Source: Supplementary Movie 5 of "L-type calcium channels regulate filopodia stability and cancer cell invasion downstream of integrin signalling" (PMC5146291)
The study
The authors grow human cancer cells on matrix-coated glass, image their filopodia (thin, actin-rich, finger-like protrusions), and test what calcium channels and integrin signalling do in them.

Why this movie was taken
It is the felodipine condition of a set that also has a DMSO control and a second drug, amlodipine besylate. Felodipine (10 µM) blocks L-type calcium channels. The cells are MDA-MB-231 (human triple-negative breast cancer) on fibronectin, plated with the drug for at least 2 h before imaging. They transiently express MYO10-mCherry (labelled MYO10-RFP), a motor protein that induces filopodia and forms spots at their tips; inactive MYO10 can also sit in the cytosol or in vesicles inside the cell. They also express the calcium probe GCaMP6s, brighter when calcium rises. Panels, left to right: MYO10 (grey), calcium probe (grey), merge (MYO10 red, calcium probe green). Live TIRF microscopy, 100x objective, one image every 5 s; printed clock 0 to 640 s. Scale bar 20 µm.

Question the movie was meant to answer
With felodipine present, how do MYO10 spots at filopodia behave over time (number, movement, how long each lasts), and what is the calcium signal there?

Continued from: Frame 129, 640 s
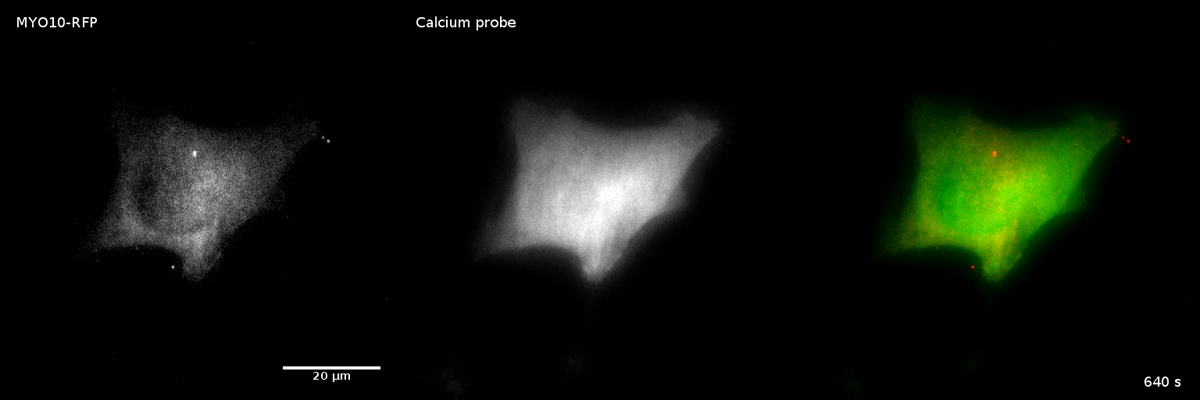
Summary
In MDA-MB-231 cells, active MYO10 walks along filopodial actin to the tip and helps tether and activate integrins there (PMC8456781), which may let the tip hold fibronectin. This cell, treated with felodipine for at least 2 h, kept a small, changing set of MYO10 spots around a nearly stationary edge, while much MYO10 stayed diffuse. Many spots lasted seconds to tens of seconds, but some held: one beside the lower right edge for about 170 s (40 to 210 s), one by the lower corner for about 210 s (310 to 520 s), and two off the upper right corner. The first of these loaded MYO10 at its tip at 220-255 s and broke up at 410 s. The second lengthened by about 2 µm at 365-375 s and kept its tip to 640 s, about 270 s. Clusters inside the lower corner dispersed by 370 s. Diffuse MYO10 left the right half of the body by 100 s, drained from the lower corner by 410 s and built up beside the nucleus to 520 s. After 600 s most faint outer spots were lost. GCaMP6s brightened at 0-5 s, partly together with MYO10, rose modestly again at 295-370 s, and ended dimmer, so calcium may have fluctuated and eased, though bleaching or focus could contribute.

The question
Partly answered. With felodipine, MYO10 spots were few, about four clear outer ones at a time. Most were brief. They moved a few micrometres by tip loading (220-255 s), extension (365-375 s and 525 s), partial retraction (190-220 s, 475-500 s) or sliding along the edge (180-200 s). A few were nearly fixed for up to about 270 s, so felodipine did not abolish durable tips. GCaMP6s filled the cell body, but only a faint signal, possibly bleed-through, sat on the brightest outer spots (for example 330 and 640 s) and none on many others. In the paper's DMSO movie, the same count gives about 38 outer spots at a time, partly helped by a larger cell and a neighbour. There, about a third of tips seen for at least 10 s last over 100 s, against under a tenth here, and about 95% carry a clear GCaMP6s spot. The amlodipine movie resembles felodipine, with few tips and little GCaMP6s on them. This fits L-type block reducing stable tips and their calcium signal, but it is one movie per condition, with different display contrast, and the GCaMP6s spots also reflect how much probe is in the tip.

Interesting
1. The upper right corner hosted MYO10 tips for most of the movie (220-640 s), and one filopodium there extended twice, by about 2 µm at 365-375 s and about 1 µm at 525 s, with MYO10 along its shaft. It may be restarting growth from an adhering tip, as described for MYO10 filopodia (PMC5651867). The first extension is clear, the cause is not. Imaging LifeAct, paxillin and active integrin there would test it.

2. A touching pair of MYO10 spots over the cell body stayed put for the whole movie, outlasting every outer tip, and its dimmer member brightened late. Nearby, a spot recurred at one site (375-440 s and 520-585 s). These could be tethered vesicles, a perinuclear compartment or ventral actin structures. Their persistence is clear, their identity unknown. Endosome and centrosome markers, an actin label or a motor-dead MYO10 would help separate these.

3. Diffuse MYO10 shifted between regions: over the right half of the body it more than halved by 100 s, then roughly tripled by 520 s, while the lower corner fell to a third by 410 s. GCaMP6s changed far less in the lower corner, so the motor pool may really move, though saturation hides the right half and changes in how closely the cell lies to the glass could contribute. A membrane marker and a cytosolic marker in the same TIRF field would show which.

